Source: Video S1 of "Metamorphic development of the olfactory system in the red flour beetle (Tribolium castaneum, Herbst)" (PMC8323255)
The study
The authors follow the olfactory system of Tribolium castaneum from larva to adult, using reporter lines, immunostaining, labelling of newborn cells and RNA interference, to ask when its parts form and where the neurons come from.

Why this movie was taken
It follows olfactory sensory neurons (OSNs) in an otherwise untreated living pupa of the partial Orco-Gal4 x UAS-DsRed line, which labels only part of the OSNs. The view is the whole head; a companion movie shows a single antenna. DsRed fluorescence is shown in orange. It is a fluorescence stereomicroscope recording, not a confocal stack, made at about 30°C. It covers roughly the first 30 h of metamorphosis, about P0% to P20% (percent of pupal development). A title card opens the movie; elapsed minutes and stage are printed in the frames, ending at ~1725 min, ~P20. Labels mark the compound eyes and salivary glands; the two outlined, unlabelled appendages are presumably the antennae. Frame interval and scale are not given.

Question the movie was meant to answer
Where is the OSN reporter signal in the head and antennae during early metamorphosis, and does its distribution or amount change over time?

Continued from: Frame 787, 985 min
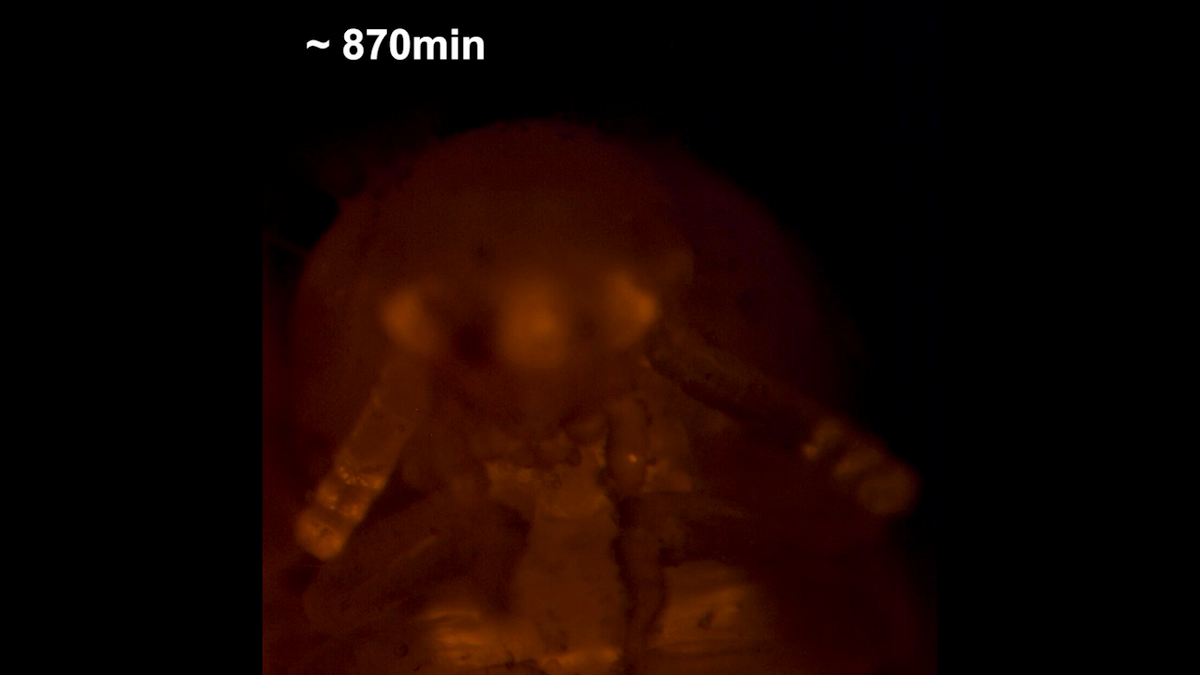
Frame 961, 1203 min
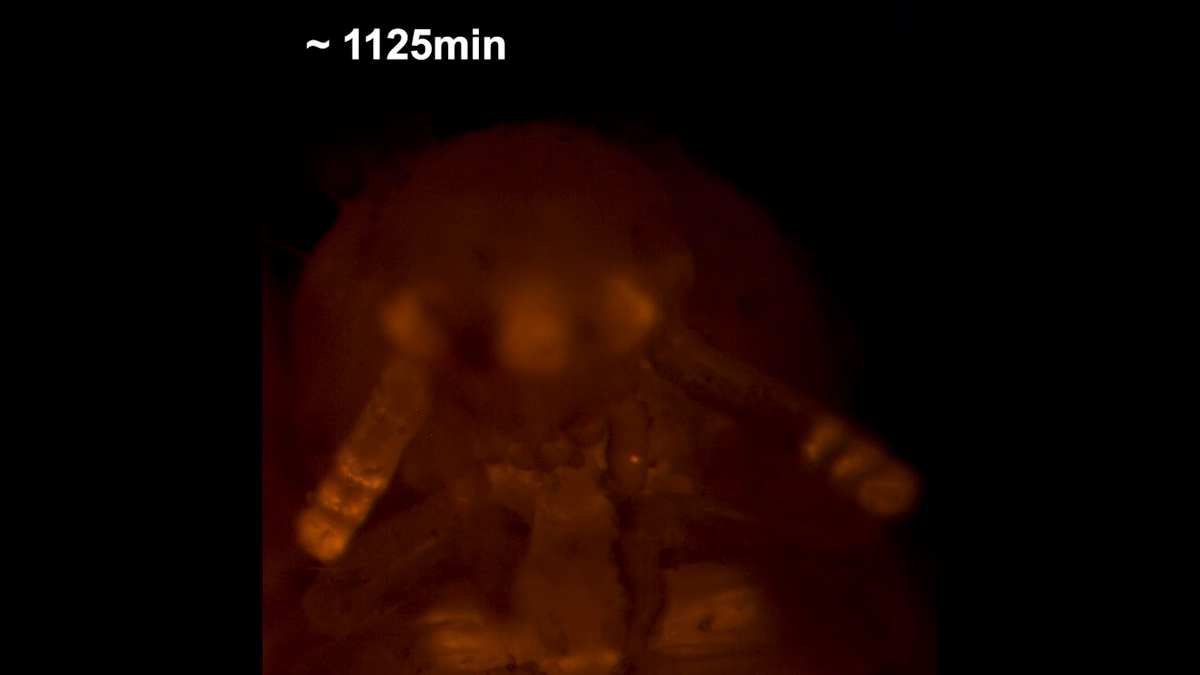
The club keeps gaining Orco-driver reporter between about 870 and 1125 min, reaching roughly P13, and within the antenna the OSN spots stay confined to the same three annuli. In the better-focused antenna each annulus brightens by about 30%; the single row of DsRed spots nearest the shaft gradually becomes a thicker, more crowded cluster, while the last annulus fills with a more even glow. The bands of the opposite club strengthen too, even as the eyes, gland region and body surface fade slightly.

Spots appearing beside the earlier row support recruitment of additional OSNs, and the stronger glow probably combines their DsRed with continued accumulation in older cells. The shaft also brightens mildly without gaining spots, so part of the increase may be autofluorescence, scattered club light or axons.

A first hint of signal also emerges inside the head: two very faint patches, one on each side of the midline, on the side of the eyes away from the mouthparts. Their pairing and their rise along with the clubs suggest the antennal lobes, where OSN axons end, but they are barely above the surrounding glow.

The grooves between annuli do not clearly deepen further; club shaping seems slower here than reporter gain.

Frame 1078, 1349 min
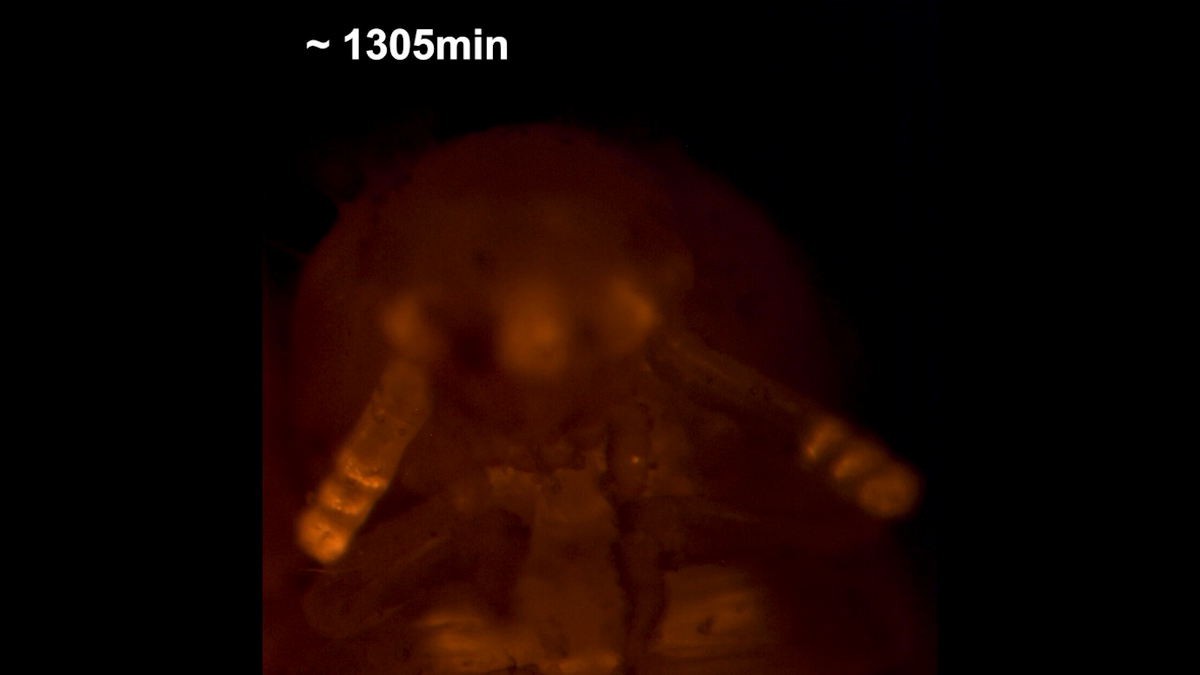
OSN reporter keeps accumulating in the club to about 1305 min, roughly P15, and a matching signal is now visible in the brain region. The three annuli of the better-focused antenna brighten by a further 15 to 20%, at about the same pace as before, and the opposite club strengthens too, while the eyes and mouthparts fade slightly.

Two paired patches, one on each side of the midline behind the eyes, grow clearer in step with the clubs, and a thin streak along the shaft of the less-focused antenna sharpens with them. Antennal OSNs project to the antennal lobe of the same side (PMC5067906), so these are probably DsRed-filled axons in the antennal nerve and their endings in the antennal lobes. Driver-active brain cells or tissue rising into focus could look similar.

In the better-focused antenna, the OSN spots nearest the shaft merge into a dense curved row along the tip-facing edge of their annulus, with a similar band in the middle annulus. In adult Tribolium, sensilla basiconica form a ring at that edge of each club segment (PMC5067906). The row already lay there, so the band comes mainly from filling in and brightening; it does not show OSNs being carried along the antenna.

Faint joints emerge along the shaft without OSN-like spots.

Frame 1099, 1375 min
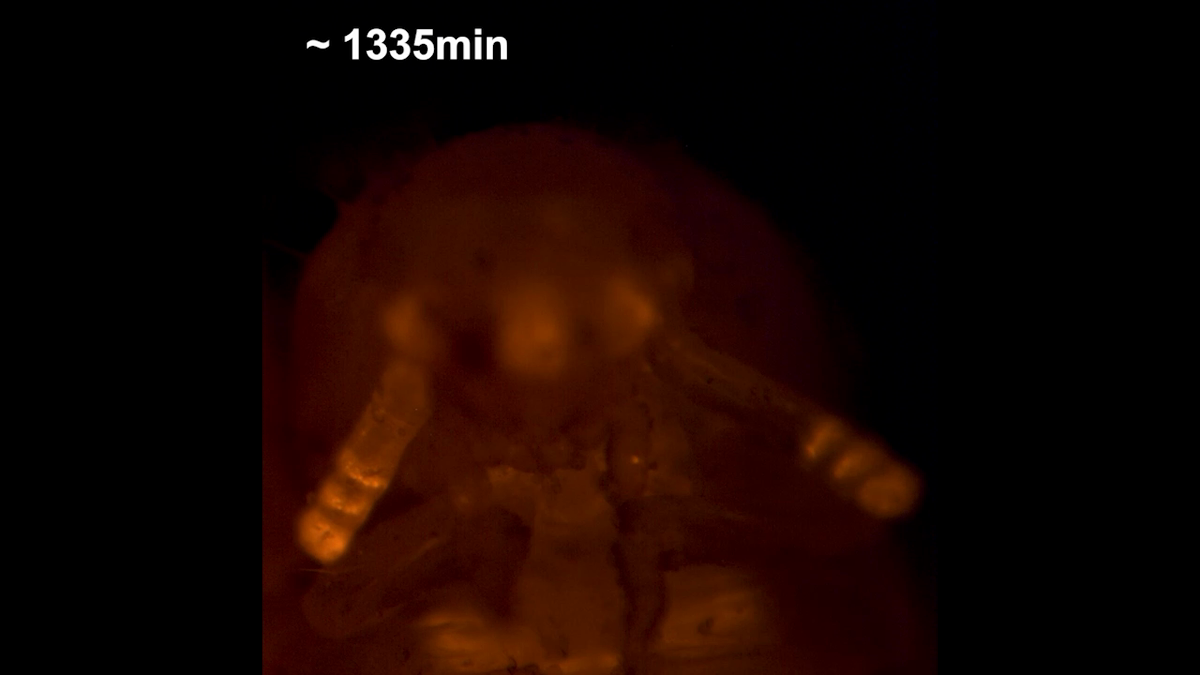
The labelled OSNs hold their banded arrangement between about 1305 and 1335 min, still roughly P15. In the better-focused antenna, the curved row at the tip-facing edge of the annulus nearest the shaft and the band in the middle annulus keep their shape, and the opposite club keeps its three bands. That persistence makes a momentary focus shift a less likely cause of the bands, though it cannot exclude a slow one. Half an hour is too short for a visible gain in labelled neurons, and the slight brightening midway affects the whole head and reverses, so it is not reporter gain.

A thin streak runs along the shaft of the less-focused antenna throughout, and the paired patches in the head also persist through the brightening. Together they fit OSN axons filled with cytoplasmic DsRed in the antennal nerve and ending in the antennal lobes, although a trachea or cuticle fold could still make the streak. The shaft shows no OSN-like spots.

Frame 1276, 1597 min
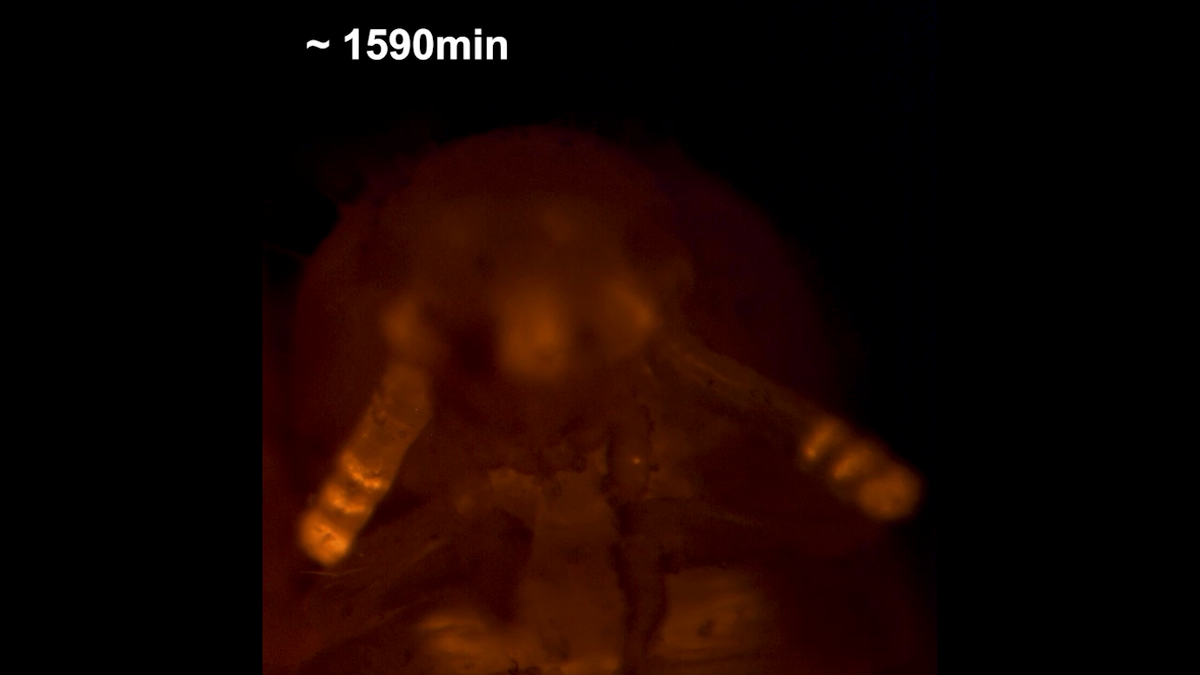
The OSN population goes on gaining reporter rather than spreading between about 1335 and 1590 min, roughly P18. In the better-focused antenna, the DsRed-positive bands of the two proximal club annuli become slightly more compact and distinct, the terminal annulus stays strongly filled, and the opposite club keeps its three bands. No spots appear along either shaft. Each annulus gains only about 10% over four hours, so recruitment and DsRed accumulation are probably slower than around P10 to P15, though crowded neurons or weak new cells would be hard to resolve.

The paired patches behind the eyes become plainly visible, and the one on the side of the less-focused antenna is the brighter. The streak in that antennal shaft sharpens toward the head over the same hours. Reporter therefore appears at both ends of the expected OSN pathway, which favours labelled axons reaching the antennal lobes, although this view cannot trace them from club to brain. A retracting epidermal edge could add to the streak but would not explain the patches.

Elsewhere the appendages keep remodelling. Late in the interval, the rounded outline of the leg beside the better-focused club fades, possibly as tissue withdraws from the pupal cuticle or the leg shifts.

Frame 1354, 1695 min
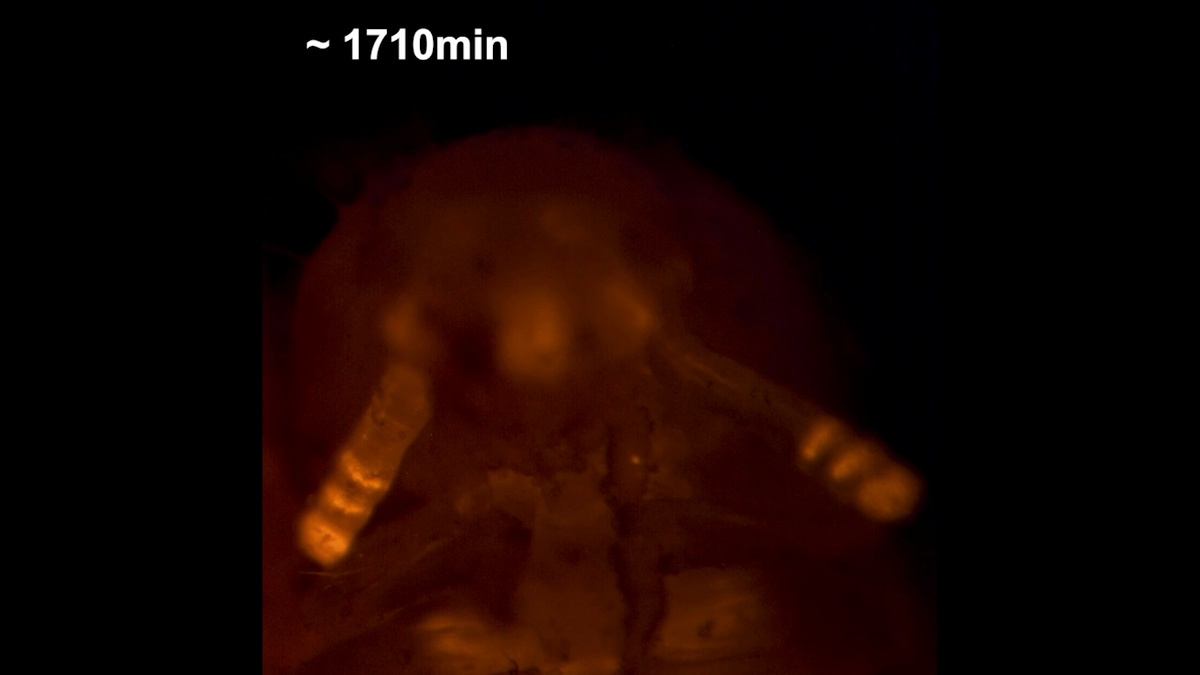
The labelled OSNs keep gaining reporter slowly to about 1710 min, close to P20. In the better-focused antenna, DsRed in the two proximal club annuli blends slightly from separate spots into smoother, more continuous bands, while the terminal annulus and the opposite club barely change. The gain is only 3 to 5% in two hours, but that is about the pace of the preceding four, so labelling has slowed since P15 without having clearly stopped. Added DsRed, closer packing of OSN cell bodies or a slight focus drift could each merge the spots.

The paired patches behind the eyes are still brightening slightly, and one now looks uneven, as if made of smaller parts. That would suit an antennal lobe whose glomeruli receive labelled axons in patches, but blur prevents a firm reading.

The mouthparts still change: the dark outline of the palp carrying the bright spot softens, perhaps because its epidermis is shifting within the pupal cuticle.

Across the first 20% of pupal life, then, OSN cell bodies appear only within the three club annuli labelled from the start, while the shaft streak and head patches probably show their axons. That shows progressive Orco-driver labelling, but neither when these neurons were born nor whether they can yet detect odours.

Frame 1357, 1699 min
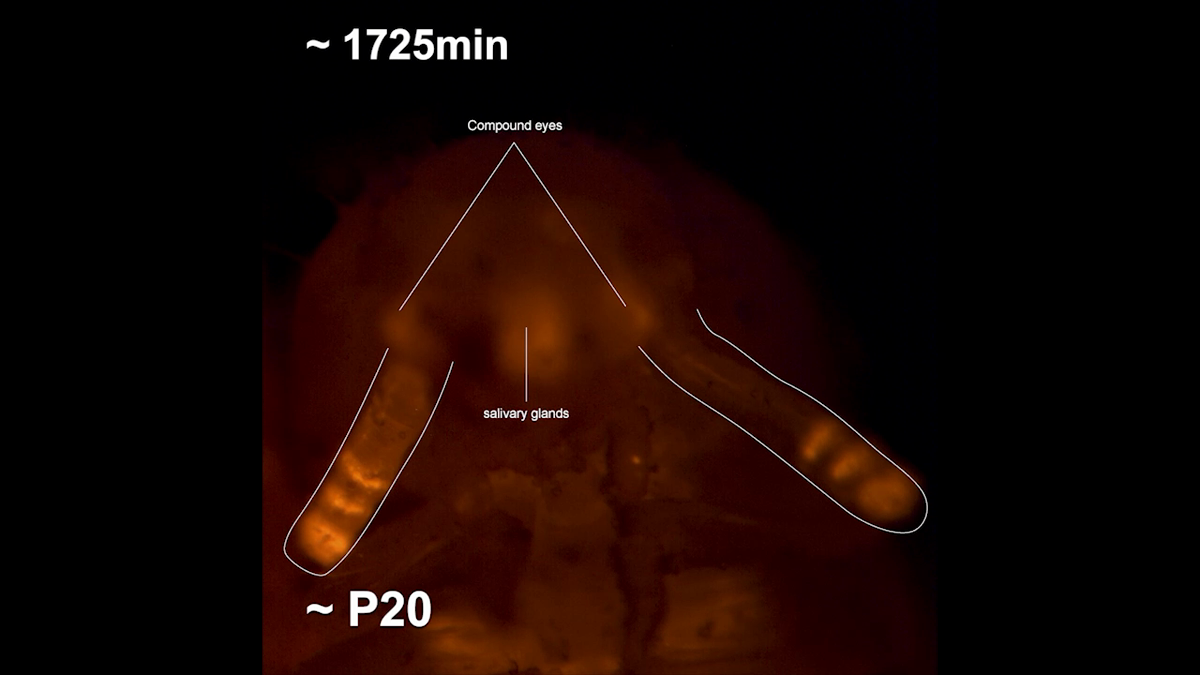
The OSN pattern does not visibly change over the last 15 min by the printed clock, which ends at ~1725 min, about P20. DsRed-positive neurons keep the same three groups in each club, with compact bands in the two proximal annuli, a filled terminal annulus and no OSN-like spots along either shaft. The clubs, eyes and glands hold their brightness, as expected over so short a time; long-lived DsRed would not reveal a driver shutdown this quickly anyway. The paired head patches, probably the antennal lobes, also remain.

The authors' returning outlines leave a dark margin around the glowing tissue, widest at the tips. That could mean the epidermis has withdrawn from the pupal cuticle, as expected when the adult antenna forms, but the outlines may simply be drawn loosely.

The end state supports a gradual rise in reporter within the future club. Whether labelling continues after P20, and when these OSNs become functional, remains open.

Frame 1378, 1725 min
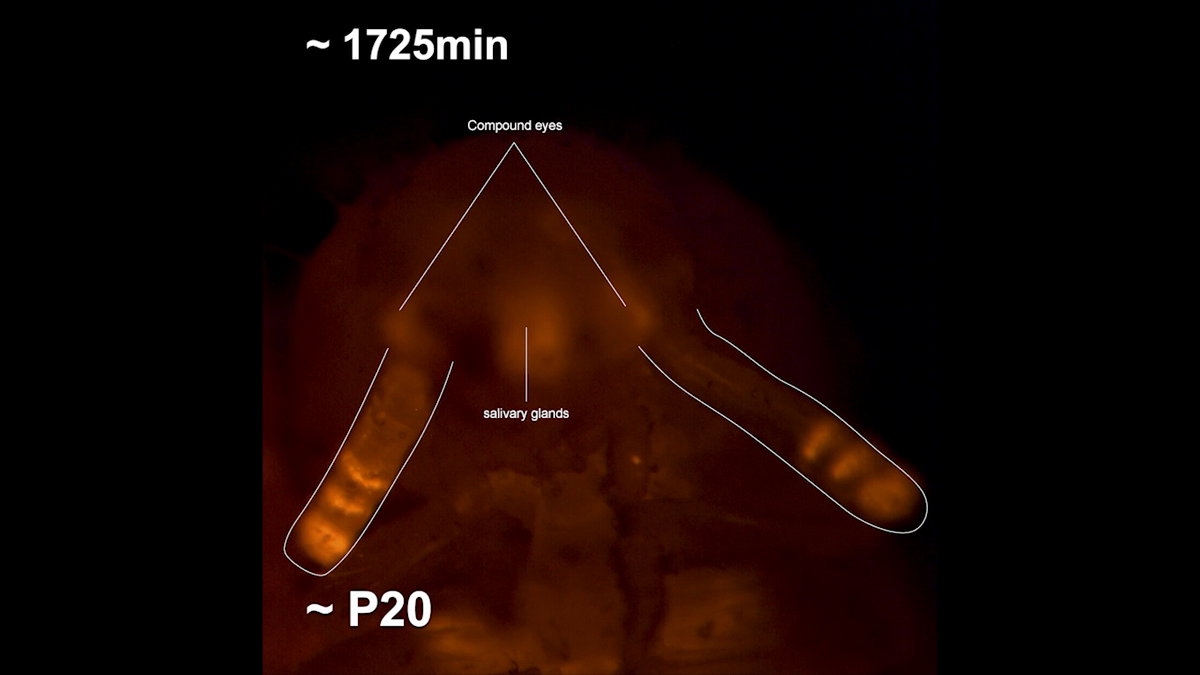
The olfactory neurons show no change here, and none should be expected: the printed clock stays at ~1725 min, P20, and the movie is holding its last image while the labels are read. This stillness therefore adds nothing about whether OSN labelling is levelling off; the gain since P15 has slowed but not clearly ended.

The held view does give the endpoint. DsRed-positive OSNs occupy three groups in each club, with compact bands in the two proximal annuli and a filled terminal annulus, while both shafts lack OSN-like spots. Two paired patches behind the eyes, absent at P0, probably mark OSN axon endings in the antennal lobes. The clubs now outshine the eyes and salivary glands, the reverse of P0. Rising Orco-driver reporter in the clubs accounts for most of that reversal, and fading of the eyes and an early fading of the glands for the rest. Because the line labels only some OSNs, unlabelled ones could still be developing unseen.

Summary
Olfactory sensory neurons (OSNs) in the pupal antenna develop inside the epidermis that becomes the adult club. In this line, the Orco driver switches on DsRed in some of them; DsRed lags behind driver activity, probably only by an hour or a few, and outlasts it. Printed times are used here.

At 0 min (P0), DsRed-positive OSNs already occupy the three distal annuli, so the driver came on before pupation. To about 630 min the pattern holds while the surrounding head dims. By 840 min (about P10) both clubs gain signal and their annuli bulge into separate blocks; the authors mark rising OSN numbers at 855 min. The clubs brighten steadily to about 1305 min (P15), as OSN spots fill in to compact bands in the two proximal annuli and the terminal annulus glows broadly. The rise then slows but continues to 1710 min (close to P20). From about P13, paired patches emerge behind the eyes and a streak sharpens in one antennal shaft, probably OSN endings in the antennal lobes and axons in the antennal nerve. Neuron recruitment and DsRed accumulation probably both contribute, but this view cannot separate them.

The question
The movie answers clearly where the antennal signal lies, and partly how its amount changes. DsRed-positive OSNs stay in the three distal annuli of both antennae, with no OSN-like spots along the shafts. Compared with 120 min, the clubs are brighter at 840 min, brighter again at 1335 min and brightest at the end, when the annuli of the better-focused club are about 2.3 times as bright. The eyes fade throughout; the glands fade until about P10 and then hold. The increase is therefore local. Cell number cannot be counted here, but the companion view of one antenna shows spots becoming more numerous, and its authors call the end pattern mostly adult-like. The paired head patches rise in step with the clubs and probably extend the answer to the brain. The eye, gland and palp signals cannot be assigned to OSNs, and neuron birth and function are not shown.

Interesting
1. Paired patches appear behind the eyes from about P13 and brighten in step with the clubs, while a streak sharpens in one antennal shaft. Labelled OSN axons reaching the antennal lobes would explain both. I am confident the patches are real, moderately confident of their identity; driver-active brain cells are an alternative. Anti-DsRed with a synapsin stain in brains at P5, P13 and P20 would decide.

2. The terminal annulus fills broadly while its neighbours form bands at their tip-facing edges. In adults, sensilla basiconica ring that edge of each club segment, and the terminal segment has the most numerous and diverse sensilla (PMC5067906), so this probably foreshadows the adult layout. The bands keep their place from about 240 min, so filling in seems likelier than cell movement along the antenna. Confocal tracking with a membrane marker, and Orco-antibody counts per annulus, would test this.

3. A small round spot stays on one palp and moves with it, without the steady rise of the clubs. It could be a palp chemosensory organ, since this driver labels some palp Orco neurons (PMC5067906), or autofluorescent cuticle. I am confident it belongs to the palp, but its identity is open. Driver-only and reporter-only controls, with Orco immunostaining of the palps, would decide.

